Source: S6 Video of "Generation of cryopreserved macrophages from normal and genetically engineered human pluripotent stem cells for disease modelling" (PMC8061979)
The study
The authors make macrophages from a human iPSC line (01279, healthy male donor) and from isogenic lines engineered to carry disease-associated mutations, and compare them live and after freezing and thawing.

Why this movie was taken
It is one of a set of phagocytosis assays, one per line and condition. Here the cells are thawed cryopreserved macrophages homozygous for GRN R493X (early stop in progranulin, a model for neuronal ceroid lipofuscinosis), plated in a 96-well plate at 15,000 per well and given pHrodo Red S. aureus bioparticles (0.5 µg/well). Single panel: phase contrast (grey) overlaid with red fluorescence. pHrodo fluoresces more strongly as pH falls, as in the phagolysosome. IncuCyte S3, 10x, one image every 2 h for 6 days; printed clock from 0d 1h 39m to 6d 0h 0m (whether zero is exactly particle addition is not stated). Scale bar 400 µm; field 1.75 x 1.29 mm.

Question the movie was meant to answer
Do these thawed cells take up the particles, and how do the red signal and the cells change over time?

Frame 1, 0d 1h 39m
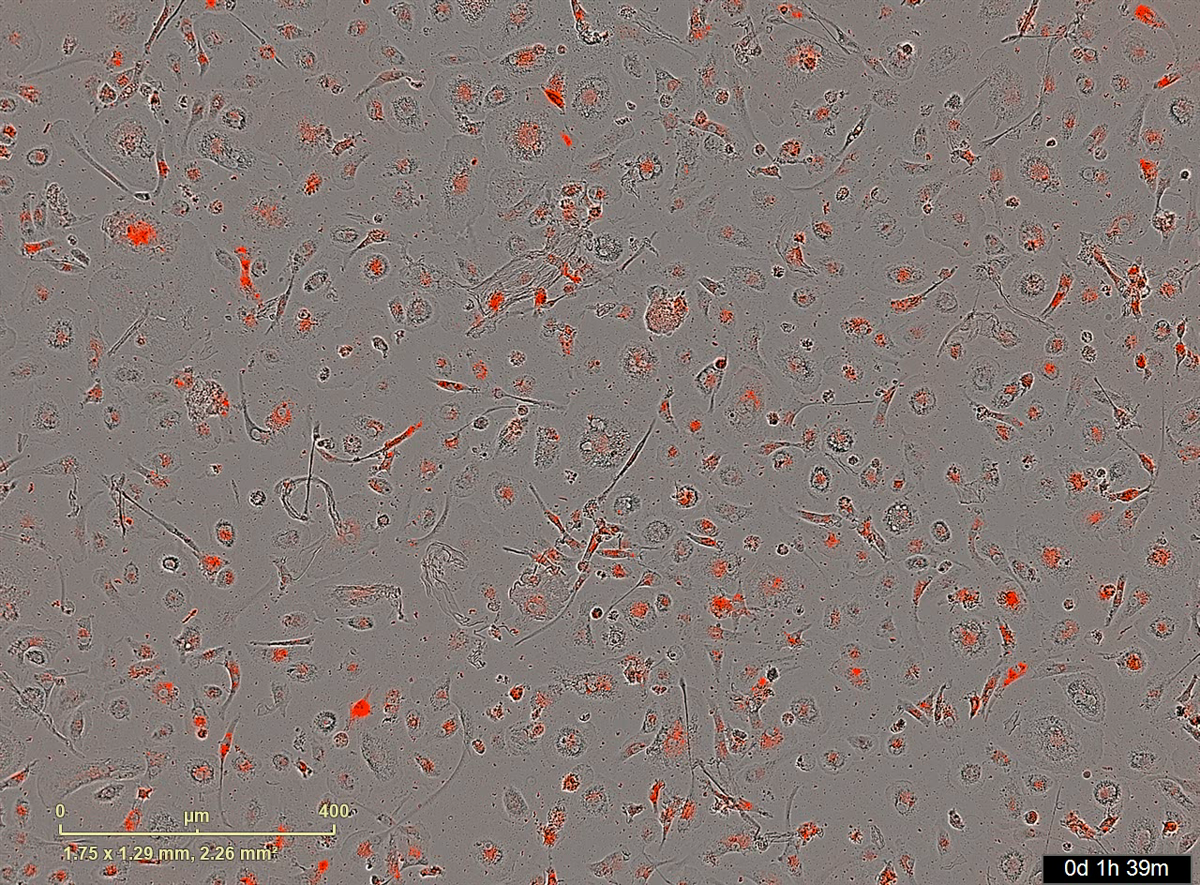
These are human iPSC-derived macrophages, thawed from frozen stock, and their job here is to find, engulf and acidify bacteria. In macrophages generally, surface receptors bind a particle, actin-driven membrane closes around it, and the new phagosome fuses with lysosomes while proton pumps lower its pH. pHrodo on the killed S. aureus brightens along that last step, so it reports delivery to an acid compartment rather than binding alone. Progranulin normally reaches lysosomes and supports their function; because R493X stops it early on both alleles, the assay asks whether uptake and acidification still work, and whether cells and signal hold up over six days.

By 1h 39m uptake is already well under way. Many cells carry pHrodo signal in grains clustered around the nucleus, where lysosomes gather, while most specks between cells are dark, as expected for particles still at neutral pH, though some may be debris. Loads vary widely: some cells glow throughout, others barely, probably reflecting differences in particle encounter or maturation. The population is mixed too, with broad, flat, granular cells beside spindle-shaped ones with long processes and a few small, round cells that may be poorly attached or dying. Without a no-particle control, autofluorescence could contribute to the brightest cells.

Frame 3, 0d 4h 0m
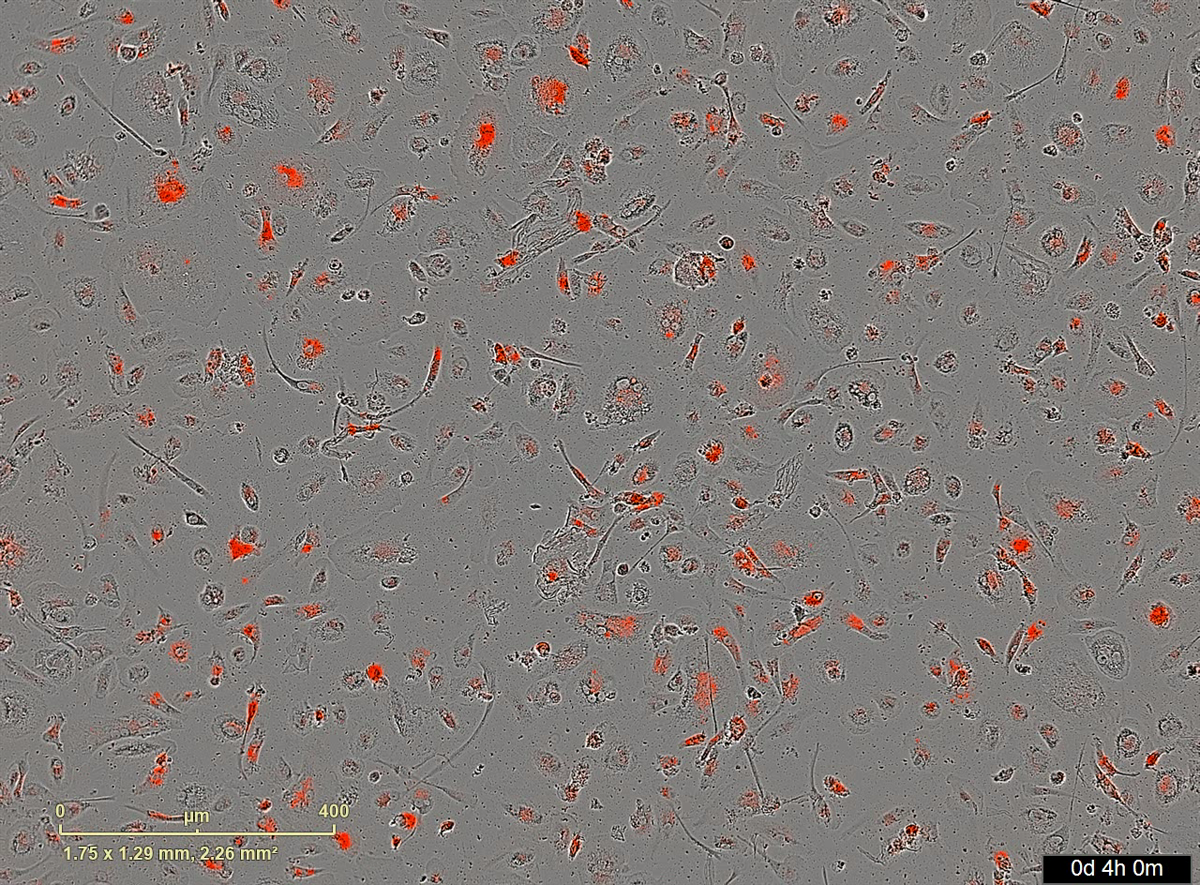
The macrophages are now sorting their cargo as well as taking it up. In several broad, flat cells, the weak pHrodo grains scattered through the cytoplasm at 1h 39m have become a bright, compact patch beside the nucleus by 4h. One of these cells had already begun to brighten by 2h. This fits phagosomes moving inward along microtubules, probably by dynein, and acidifying as they fuse with perinuclear lysosomes, although continued uptake could add to the brightening. At least in these cells, loss of progranulin has not blocked acidification.

The response remains uneven: other cells stay faint, and many dark specks remain between them, so visible particle clearance is incomplete. The first frame's background haze has gone, so apparent dimming of faint cells is not good evidence that they lost signal. Spindle-shaped cells are also remodelling: one long, looped process has collapsed and a pHrodo-bright cell body now lies beside it. That shows active shape change, but whether that cell moved in or retracted its own process cannot be told at this interval.

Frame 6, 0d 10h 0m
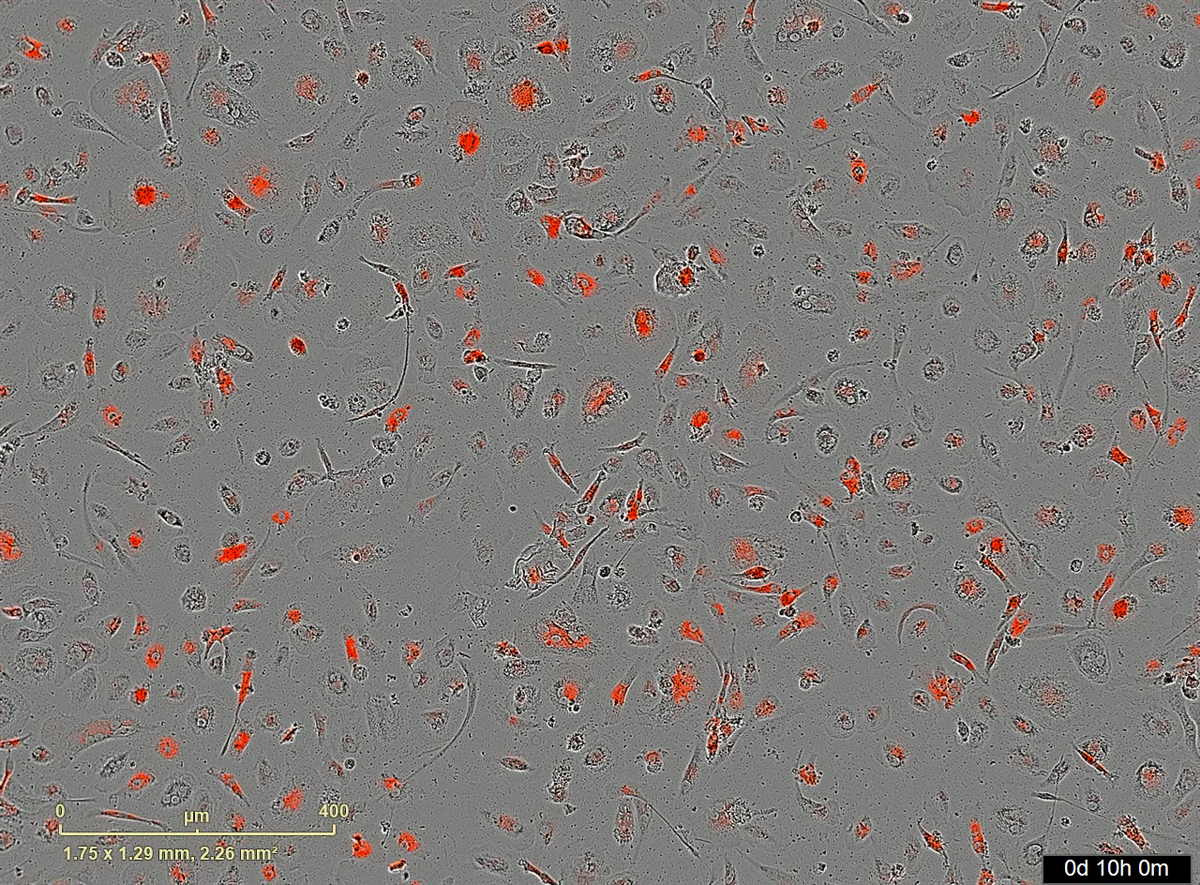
The macrophages are now acidifying cargo across the population: total pHrodo signal in the field rises by about a third between 4h and 10h, so continued uptake, phagosome maturation or both are adding to the acid-held load. Timing differs between cells. One broad, vacuole-filled cell carried only faint pHrodo grains at 4h, brightened strongly by 6h and remains bright at 10h. Several early responders keep their patch beside the nucleus, which argues that without full-length progranulin their compartments can still maintain a low pH. It does not show that proteases are degrading the contents. Dark specks between cells have not thinned, so clearance is still incomplete.

The cells also migrate with their load. One pHrodo-positive spindle cell advanced roughly 100 µm while the far end of its tail stayed near the same place, stretching the process between them. Slow release of rear adhesions or weak actomyosin contraction probably explains this. Elsewhere, a fibrous bundle between two bright cells disappeared by 8h as one moved away, suggesting that cell processes were withdrawn.

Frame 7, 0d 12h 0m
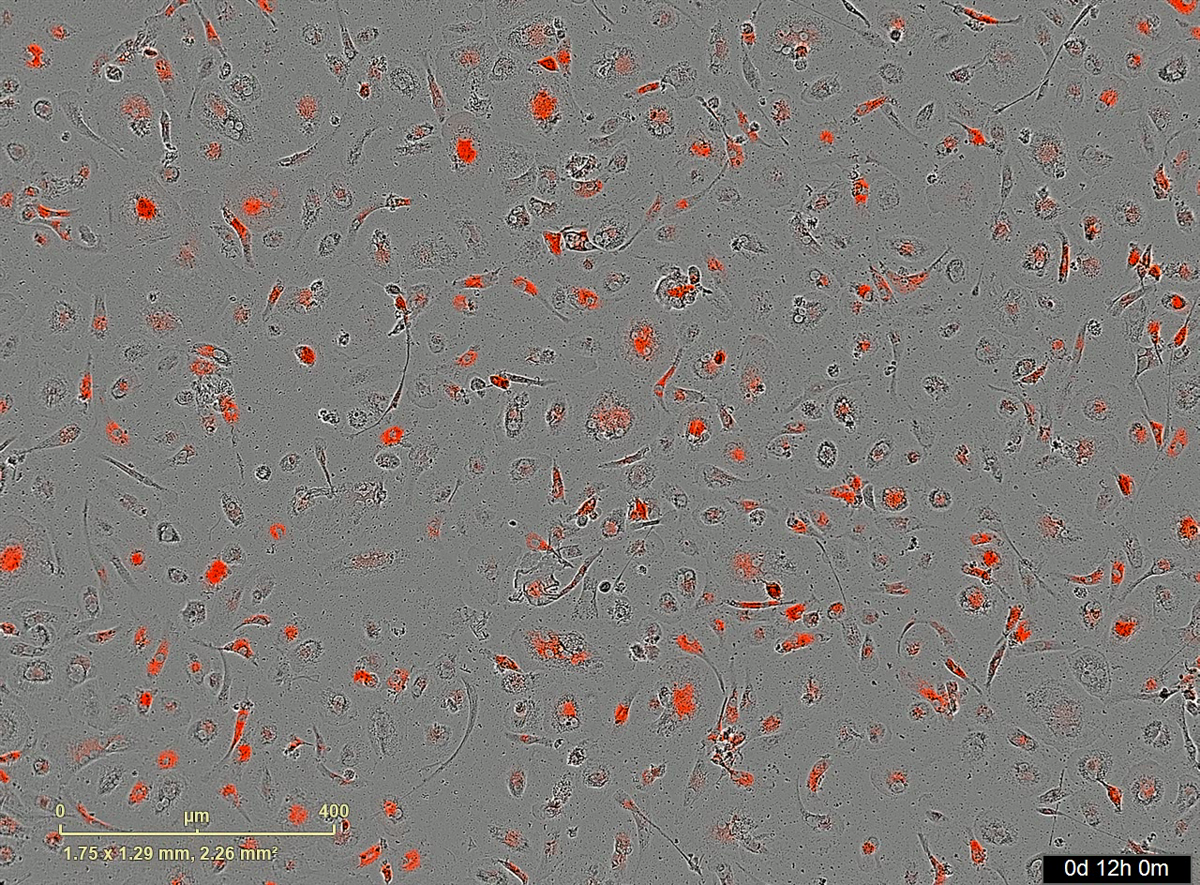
The macrophages now mostly hold and rearrange acidified cargo, with no obvious new wave of uptake. One broad, vacuole-filled cell carried a bright pHrodo patch around its nucleus at 10h; by 12h it is wider and its signal has become fainter, scattered grains. Probably it flattened and its phagolysosomes spread out, since these compartments move both ways along microtubules. Partial loss of acidity or dye, or a change in focus, could also contribute. Many other loaded cells stay bright, so this is not a general loss of acidity. Dark specks still remain between cells.

The long-tailed spindle cell has stalled, with its body and far tail tip nearly fixed. A thickening near the tip has shifted roughly 45 µm toward the body, perhaps cytoplasm being drawn forward or a second cell crawling along the process, in which case the stretched "tail" I described may not belong to one cell. Nearby, a rod-shaped loaded cell has shortened into a compact form, so shape change continues without much travel.

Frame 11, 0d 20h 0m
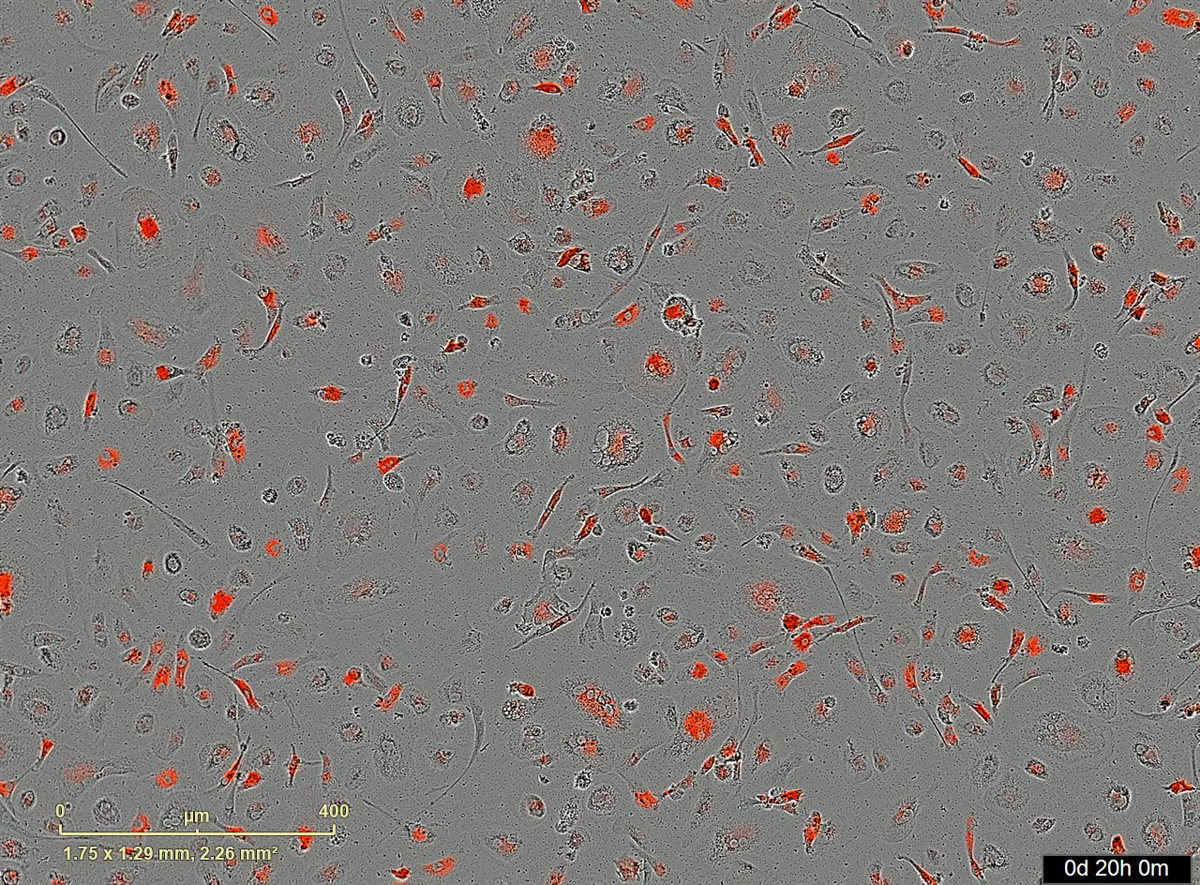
The macrophages keep holding acidified cargo while crawling and remodelling: total pHrodo signal is almost level from 12h to 20h, and dark specks persist between cells. In the vacuole-filled cell that spread at 12h, the signal regathered by 14h, shifted again, and is faint around large vacuoles by 20h. The regathering favours moving compartments or focus changes over steady loss at 12h, but partial de-acidification or dye loss could explain the later fading.

Cargo does not immobilise its carrier: a large granular macrophage crawled about 70 µm relative to its neighbours while its own total pHrodo signal stayed nearly constant, so its compartments travelled with it and probably kept their acidity. It contains several clear, round inclusions, which could be vacuoles or multiple nuclei. The long-tailed spindle that had stalled at 12h has reversed: its body moved roughly 80 µm back toward the old tail tip and the process shortened, so the "tail" has probably become a leading process. A second loaded cell already lay beside that tip at 10h, so the bodies now near it are separate cells.

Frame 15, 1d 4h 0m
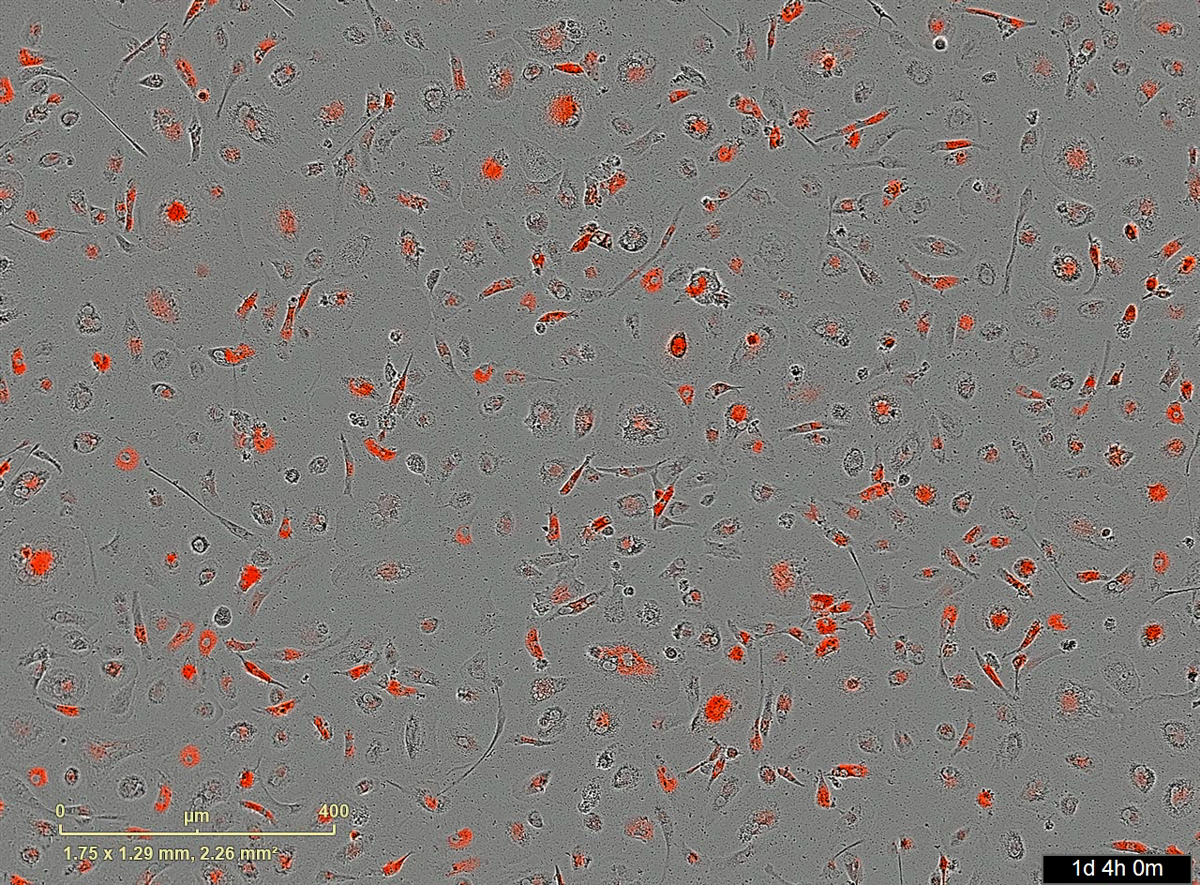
The macrophages remain in a holding phase, keeping their cargo acidic while they change shape and rearrange around one another. Total pHrodo signal creeps up by only about 5% from 20h to 1d 4h, and several broad cells still carry compact patches beside the nucleus after more than a day. This supports lasting acidification without full-length progranulin, though it still says nothing about digestion.

A packed group of loaded spindle cells loosens. By 1d 0h one loaded cell beside it has drawn out into a long spindle, and by 1d 2h another has broadened, with pHrodo around a clear nucleus. The same cells probably switch between elongated and flat forms as adhesions and actin reorganise. In mid-field, a flat loaded cell still shows open, clear inclusions at 1d 0h, then contracts into a dense oval by 1d 2h and is denser still at 1d 4h; retraction or early death could explain it. Two round, pHrodo-negative cells persist without being visibly cleared by neighbours.

The field shifts by about 40 µm here, so movement has to be judged against neighbouring cells.

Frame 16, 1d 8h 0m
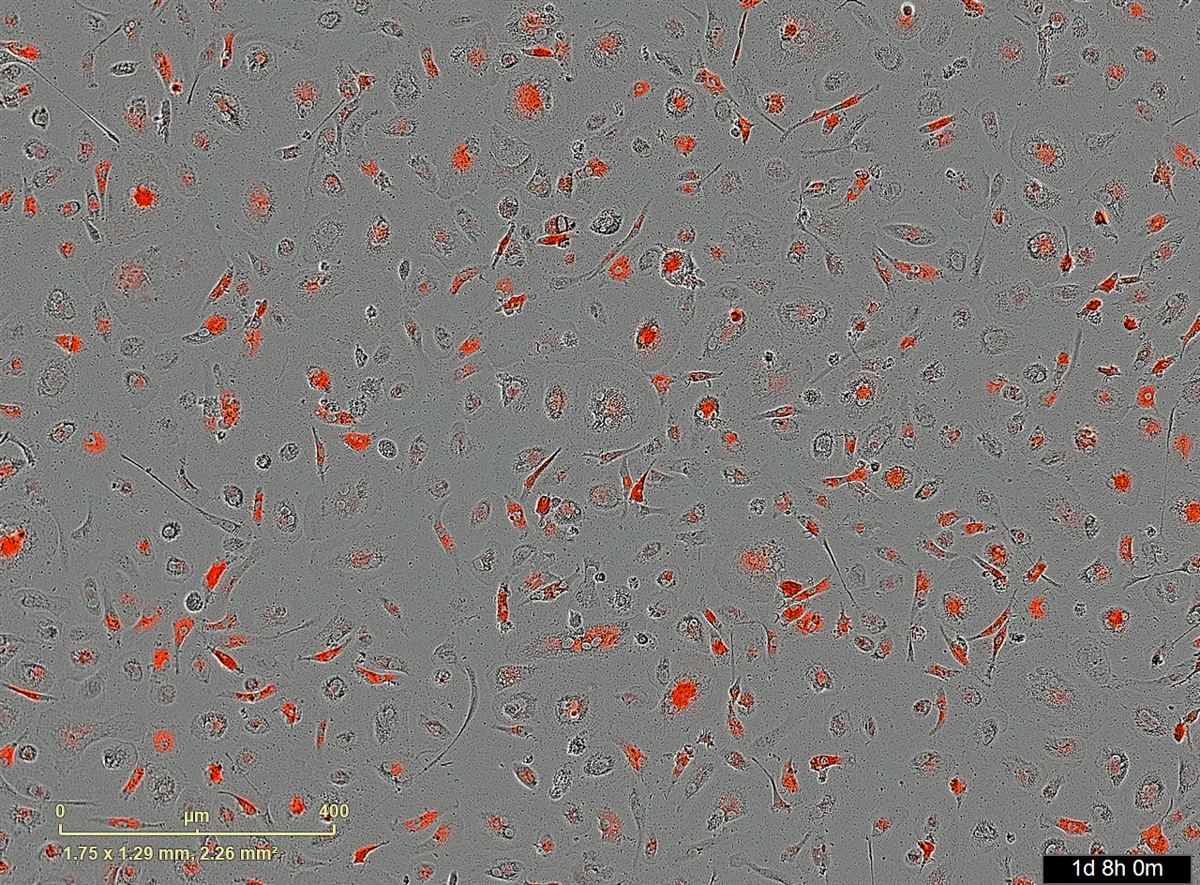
The macrophages are still holding acidified cargo while switching shape, with no clear new uptake. Compact perinuclear pHrodo patches persist at 1d 8h, and dark specks remain between cells. Measured against neighbours, because the field jumps by about 50 µm, many cells barely travel.

In the loosened group, a loaded cell that was broad around a clear nucleus at 1d 4h has now drawn out into a tapered form. Another loaded cell nearby has moved its body roughly 45 µm, apparently trailing a thin process, which suggests the rear adhesions release late. Actin and adhesion turnover therefore still work in loaded cells. Not every cell is remodelling: a long, straight process above the group keeps its length and position, so it is probably held by stable adhesions.

The dense mid-field oval now looks broader, with granular cytoplasm around it, so reversible retraction is more likely than the early death I suggested. Two round, pHrodo-negative cells persist without being cleared by neighbours.

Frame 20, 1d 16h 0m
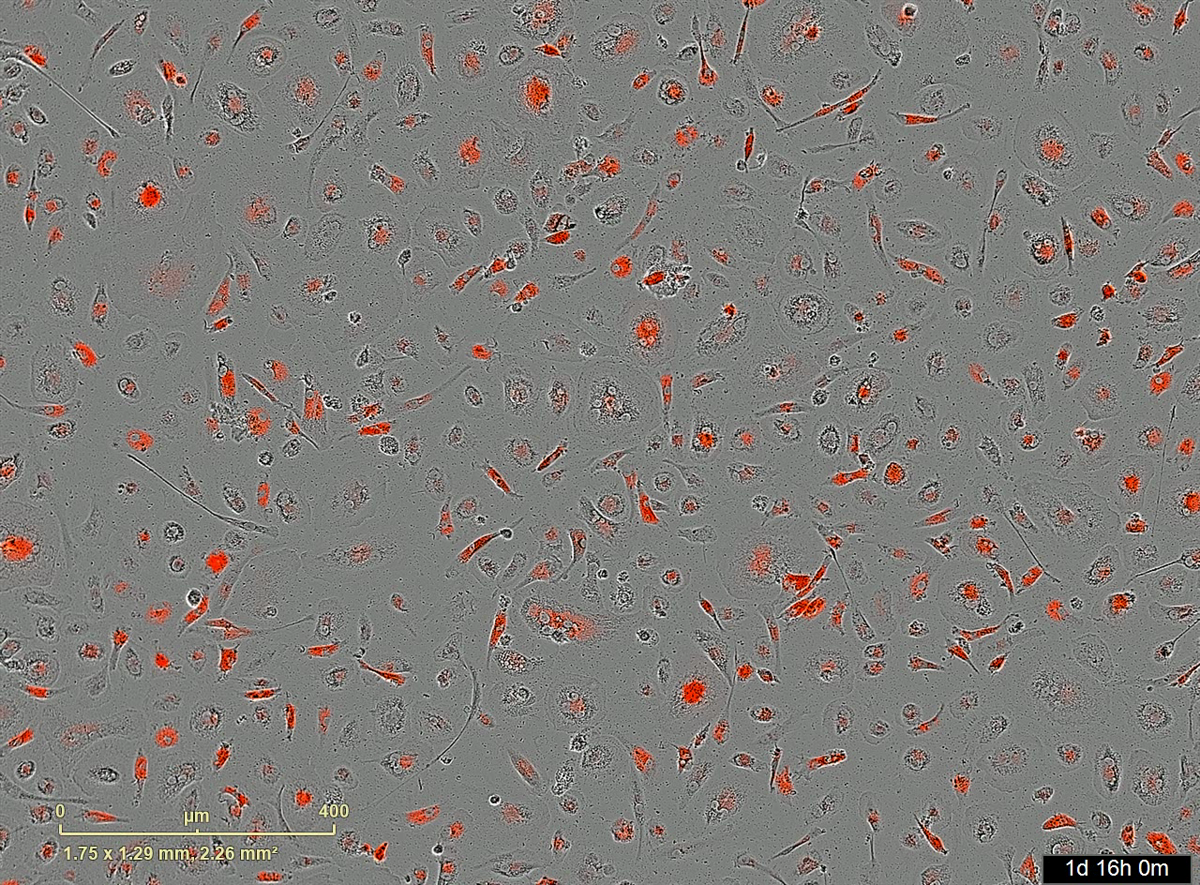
The macrophages hold their acidified cargo while spreading and contracting; total pHrodo signal is level, while the dark specks between cells are slowly thinning. Any uptake still going on must therefore be slow or offset by loss of signal. In the loosened group, an elongated loaded cell shortens by 1d 12h and becomes a rounder, ragged-edged form by 1d 16h. Beside it, a pHrodo-poor cell appears to extend a very thin sheet about 120 µm across, probably by actin-driven lamellipodial spreading.

The mid-field oval has flattened further, its pHrodo grains spread around the cell centre, which strengthens the case for reversible retraction.

One of the two round, pHrodo-negative cells shrinks from about 28 to 23 µm across between 1d 8h and 1d 14h as a loaded spindle cell comes to lie against it. Rounding with loss of adhesion or early death could explain the shrinkage. The spindle still touches it at 1d 16h without engulfing it, so contact alone is not triggering clearance, perhaps because the round cell is still alive. The other round cell persists.

